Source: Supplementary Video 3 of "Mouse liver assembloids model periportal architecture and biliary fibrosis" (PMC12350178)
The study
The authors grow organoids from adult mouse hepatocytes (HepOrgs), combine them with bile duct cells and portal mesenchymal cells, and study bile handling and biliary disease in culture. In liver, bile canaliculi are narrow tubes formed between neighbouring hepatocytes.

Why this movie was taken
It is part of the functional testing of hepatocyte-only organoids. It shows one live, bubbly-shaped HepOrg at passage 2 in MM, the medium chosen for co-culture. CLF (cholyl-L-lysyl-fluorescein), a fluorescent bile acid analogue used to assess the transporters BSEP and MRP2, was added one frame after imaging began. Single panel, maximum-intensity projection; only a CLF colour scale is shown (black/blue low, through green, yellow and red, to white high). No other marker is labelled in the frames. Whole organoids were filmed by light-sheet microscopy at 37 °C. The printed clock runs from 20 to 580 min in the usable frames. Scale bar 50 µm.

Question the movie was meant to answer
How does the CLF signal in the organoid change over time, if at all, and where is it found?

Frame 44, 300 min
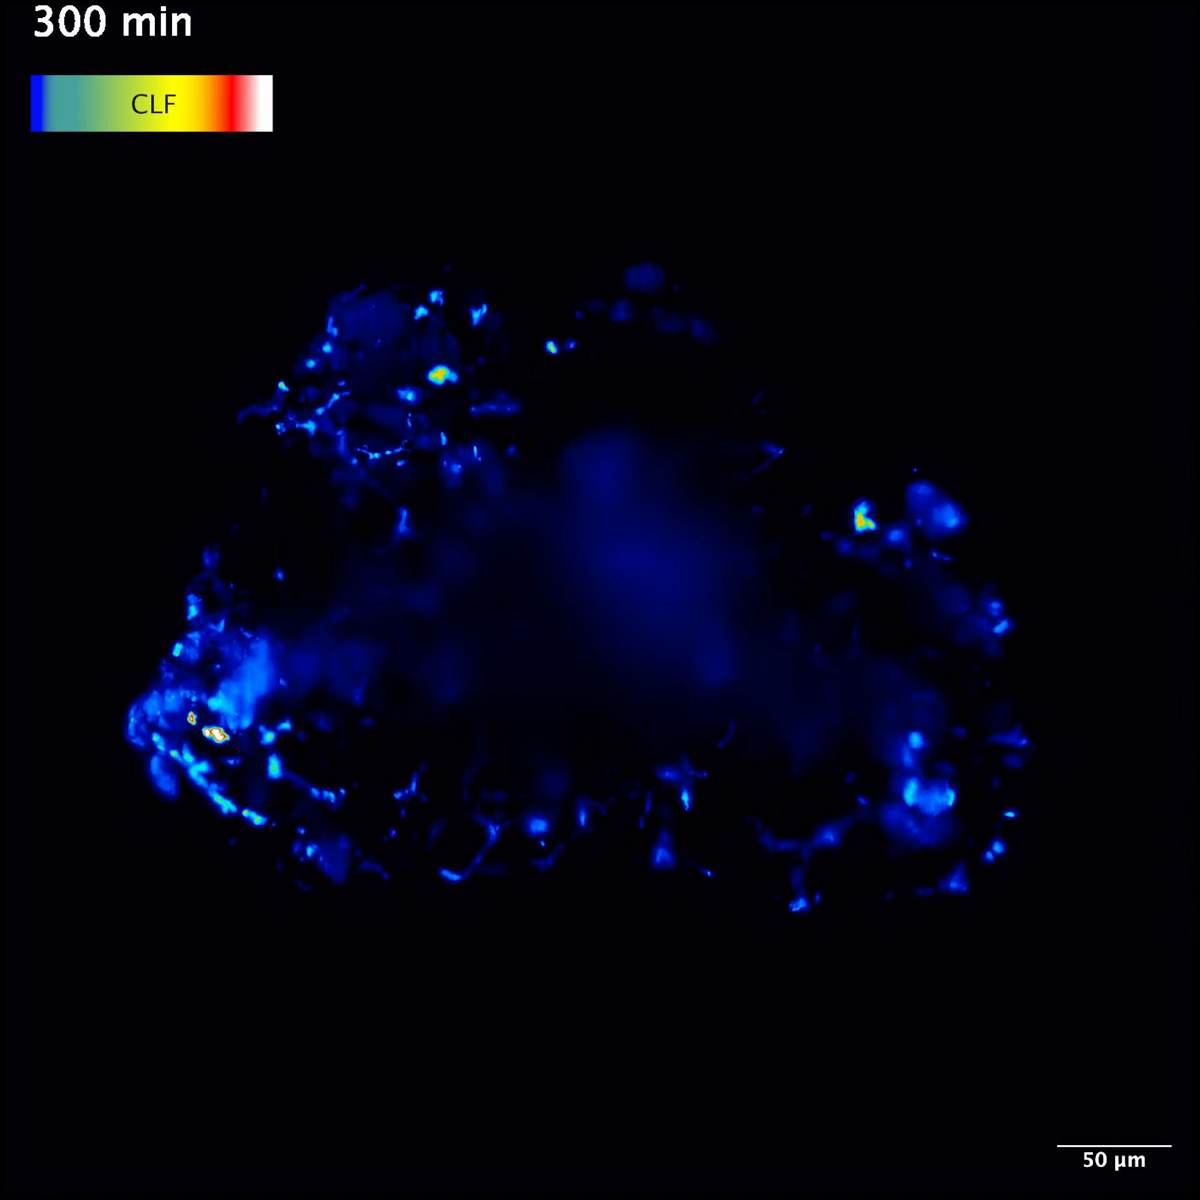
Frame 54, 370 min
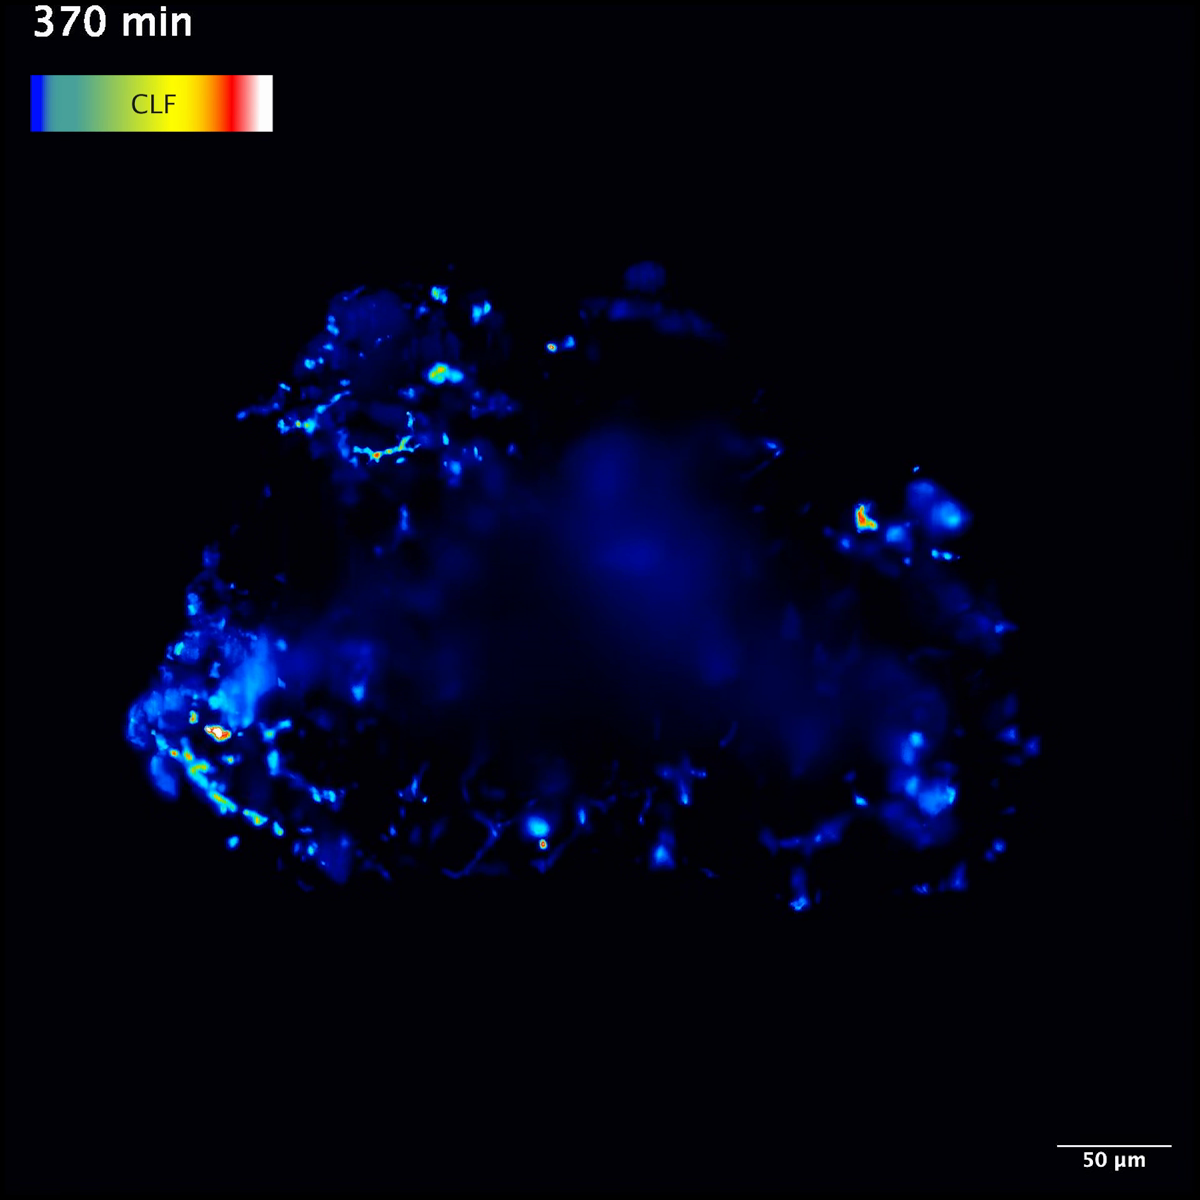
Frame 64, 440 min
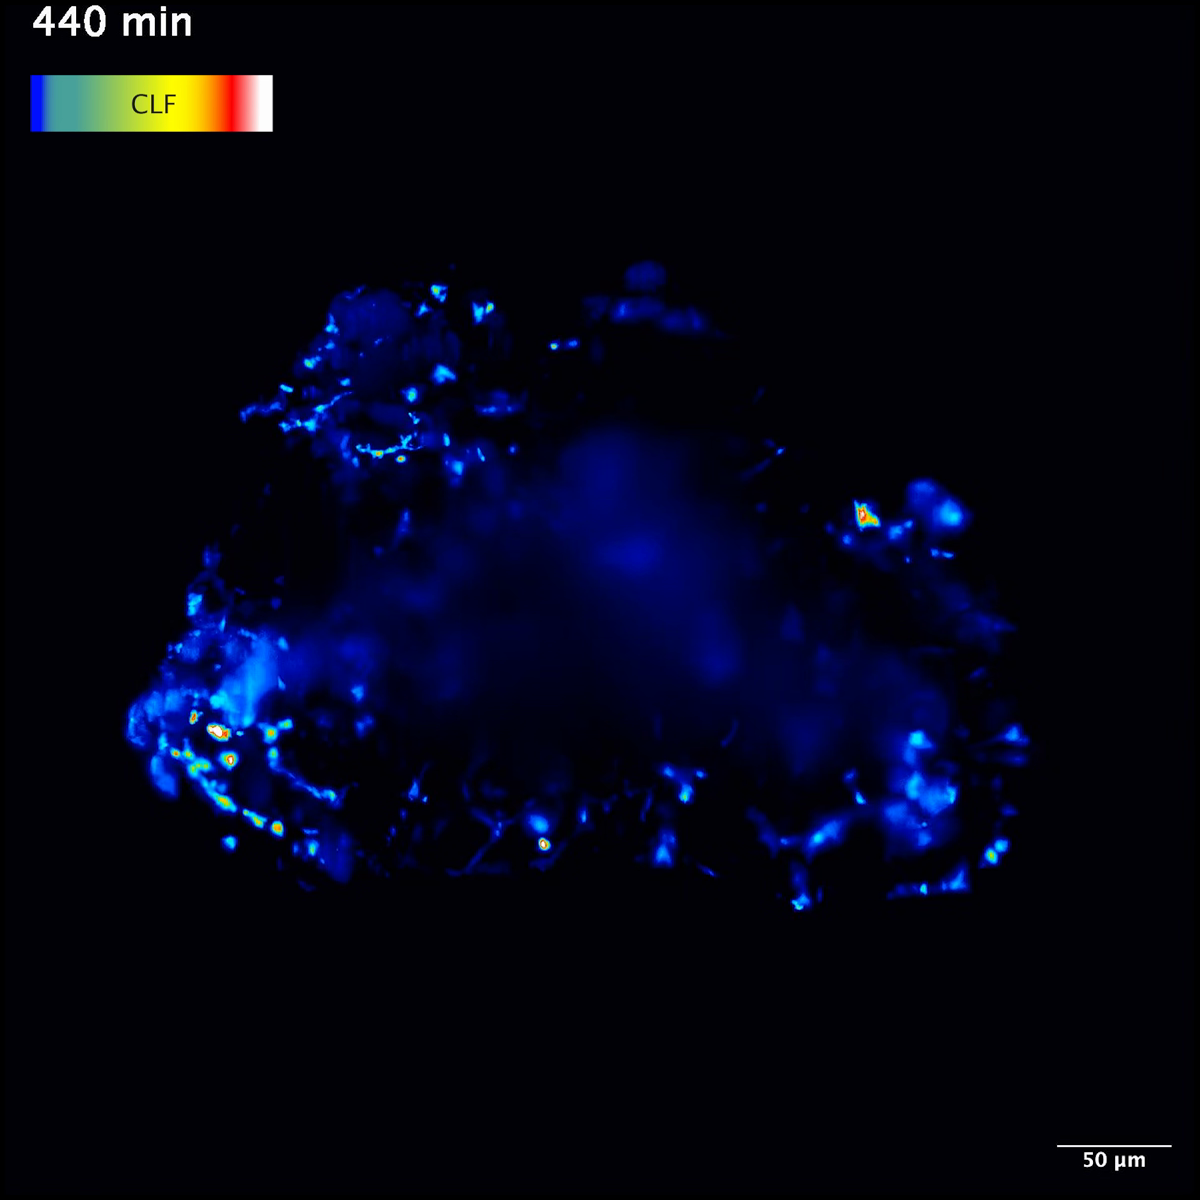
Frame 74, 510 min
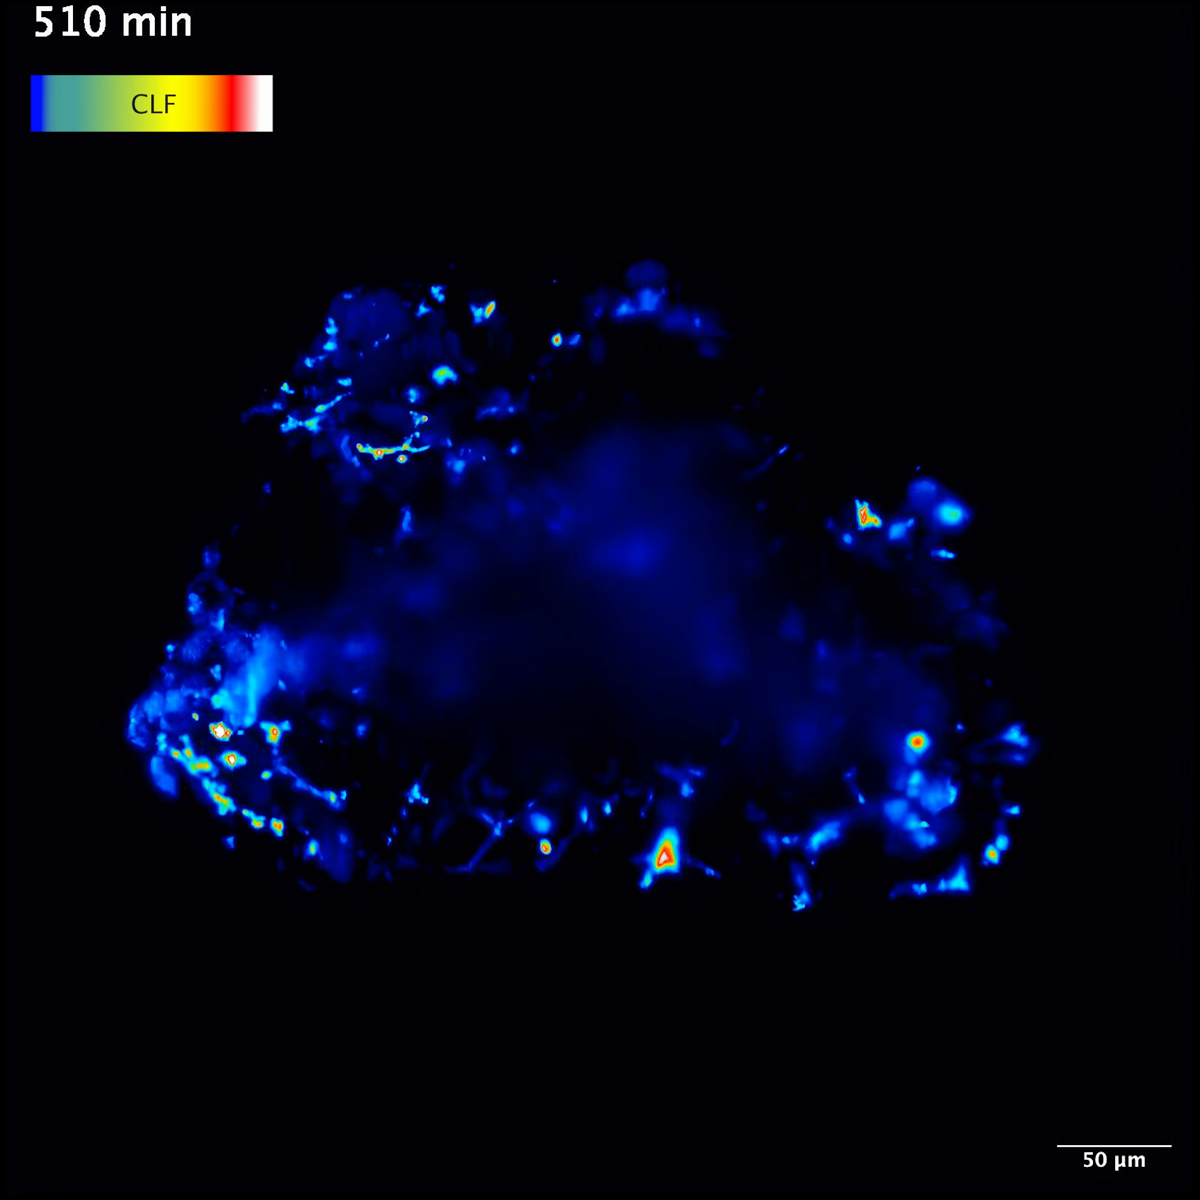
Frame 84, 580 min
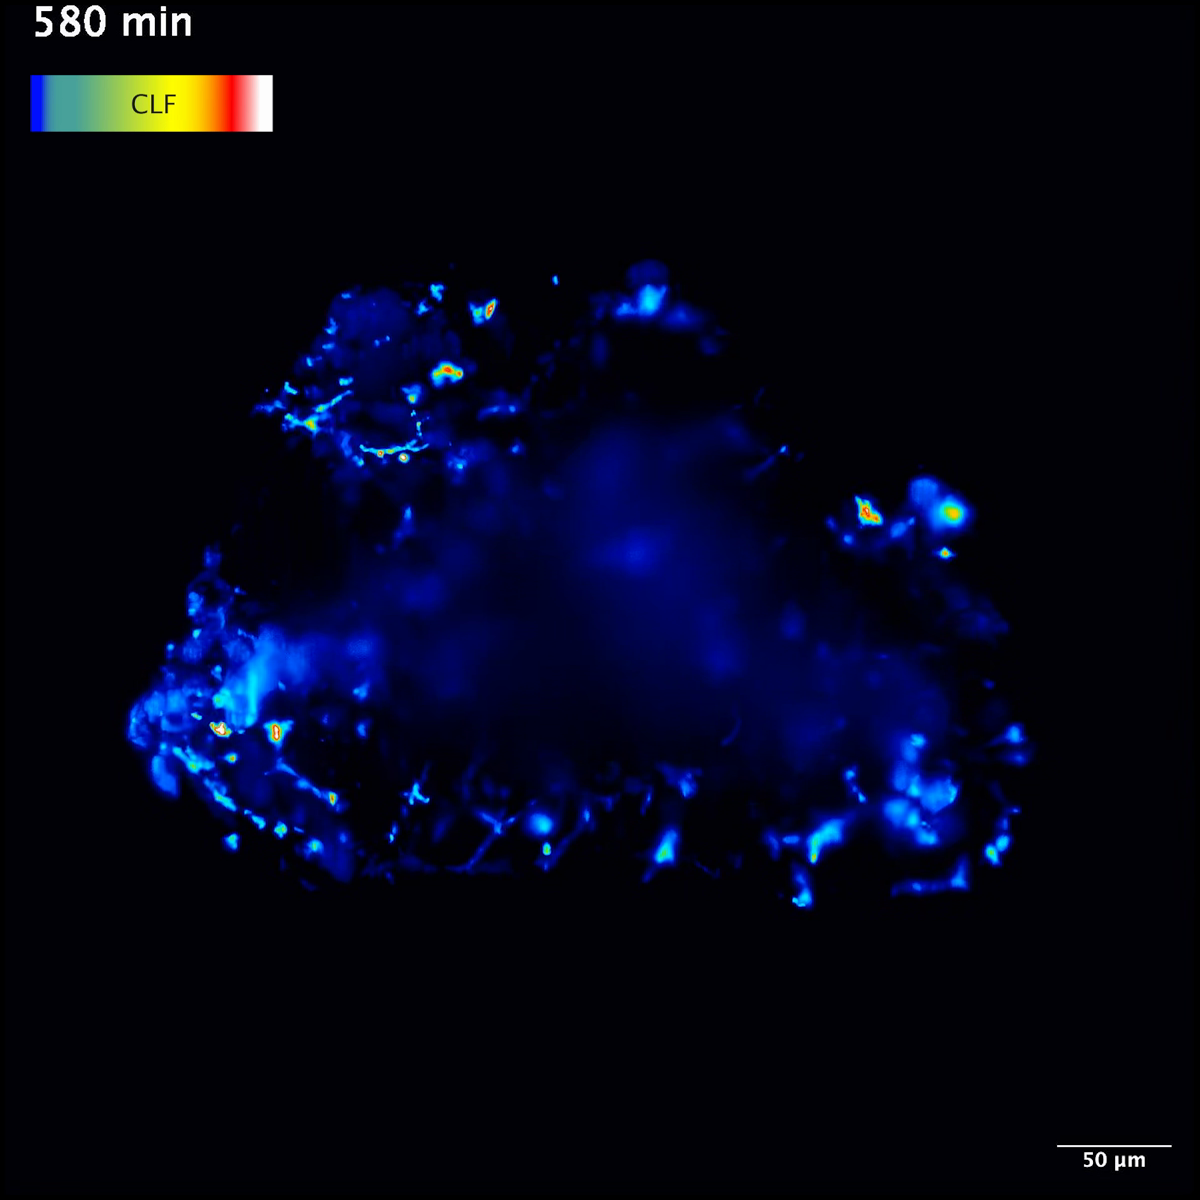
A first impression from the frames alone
A junction fills over tens of minutes and loses most of its core within one or two frames. The site rises from about 460 min, reaches near the top of the scale at 490-510 as a triangle with arms, then drops sharply by 520 and ends as a dim wedge. Slow filling with abrupt loss suggests a threshold: valve-like opening, triggered contraction, or seal rupture. Its arms dim too, so no simple push into visible neighbours is seen. It does not refill strongly in the remaining hour, unlike flickering sites elsewhere.

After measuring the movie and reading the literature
Bile pocket fills slowly, half-empties, keeps flickering
In a mouse liver-cell organoid, one bile pocket gains fluorescent bile acid for about an hour, loses roughly half of that gain within ten minutes, then partly refills and drains again, most likely an ordinary case of the swelling and collapsing already known for bile canaliculi.

What cannot be decided comes first: this movie carries one dye, as a projection, every 10 min. Contraction, opening to a neighbour, leak and a small local tilt cannot be separated, and a threshold is not tested by one pocket.

What is seen is one event in one pocket. A dim spot present from early on brightens from about 460 to 500 min with its arms. Between 510 and 520 min it loses about 31% of its peak and 42-47% of its integrated signal under two assumed colour scales. The median of 112 sites changes by under 1%, and registration stays within 0.6 px, so drift, bleaching and global focus do not explain it.

Several measurements went against the first reader. Repeated frames leave 58 distinct images of 85, so the drop is one 10 min step. About half of the gain is lost, not most of it, and the white core exaggerates this. The pocket rebounds at frame 80 and drops again at 81. Twenty-seven of 112 sites show an equal or larger relative step. Two of 112 sites gain clearly at the drop, both on one junction within 160 px, so transfer to a neighbour is not excluded; but step correlations are weak.

One measurement went against my own reading: the outline does not shrink at the drop, which disfavours simple squeezing.

The best class of explanation is spontaneous swelling and partial emptying of a canalicular pocket (about 0.65). The nearest paper opened reports opening and closing every 20-30 min, with expulsion into tubular lumen, in human hepatocytes; mouse hepatocytes swell and collapse repeatedly. What remains new is the 3D organoid setting.

Similar transients are frequent in Videos 4, 12 and 13 and few in 1 and 5. On spaced sites, falls outpace rises in Video 4 (28 of 68 events against 7) and Video 12 (24 of 40 against 9) under both scales. The main movie passes under one scale only, and Video 13 does not. Repeated peaks at a site do not settle at a consistent level in Videos 4 and 12, which gives no support to a fixed threshold.

The paper prints this organoid at 50 and 200 min, before the event, with actin and brightfield views. The other CLF figures opened show stills or percentages. No pocket kinetics were found. The recorded actin and raw volumes could decide. I rate this as a new case of a known kind, of low interest.

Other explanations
1. Dye moves to a neighbouring lumen (a mode of the best explanation; not excluded). Only 2 of 112 sites gain at least 0.06 at the drop, both among the 10 sites within 160 px; they are 23 px apart and are one junction, so this is one coincidence. Against: step correlations with the triangle are weak (-0.32 and -0.12), and no link is visible.

2. Leak to medium or cell through a seal (about 0.15). For: brightness falls without narrowing, arms dim too. Against: partial retention, rebound, no flare; dilution would hide leaked dye.

3. Local movement out of the light sheet (about 0.1). Stable neighbours argue against gross movement; a small local tilt is untested. The raw volume would decide.

4. Dying hepatocyte (about 0.05). The spot is lumen-like from frames 4-16 and keeps its arms to the end. No death dye shown.

5. Display and duplicate frames. They exaggerate the core loss and blur its speed, but both colour scales keep a 42-47% drop.

6. Fixed release threshold (the first reader's idea). Not supported: where sites repeat three or more times, the median within-site spread of peak level is nearly as wide as over all events in Video 4 (0.188 against 0.223, 10 sites) and Video 12 (0.155 against 0.168, 6 sites). It is narrower in Video 13 (0.061 against 0.226, 7 sites) and the main movie (0.076 against 0.162, only 2 sites) (scale A). Mixed, and fluorescence is not pressure.

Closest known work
Nearest: PMC4867683 (passages opened). Spontaneous opening/closing of canaliculi every 20-30 min, MLC2 cycling every 30-45 min, expulsion from saccular into small tubular lumen in HepaRG and primary human hepatocytes. Same: pocket with tubular arms, tens-of-minutes timing. Differs: human cells in 2D, phase contrast. Left as new: only the setting, dye-filled canaliculi of a 3D mouse hepatocyte organoid, and an unverified faster-fall tendency.

PMC4743477 (opened), highlight of Reif et al. 2015: repetitive swelling and collapsing in mouse hepatocytes for about 30 h after plating. Reif itself was not opened.

PMC9930133 (passages opened): about 20% widening before apical blebbing; laser ablation deflates the canaliculus. Imposed, not spontaneous.

PMC8272035 (passages opened): gradual repeated constriction and dilation in untreated HepaRG.

PMC8185093 (title and abstract only): organoid with canaliculus-to-duct transport.

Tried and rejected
Drift, global focus, bleaching as cause: rejected. 
Rescaling as sole cause: rejected under two scales. 
Narrowing at the drop: looked for, not seen. 
Uniqueness: rejected, 27 of 112 sites. 
Skew of step sizes in the main movie: none (23 negative, 28 positive in A; 16 and 15 in B), though big steps are more often down (29 to 16 in A, 26 to 13 in B). 
Unspaced event counts overstated independence: 131, 143 and 387 events fell to 68, 40 and 61 on spaced sites. 
Time-reversed movies swapped the fast-fall and fast-rise counts as they should; that checks the detector's symmetry, not biology. 
First cross-movie script returned nothing and was repeated.

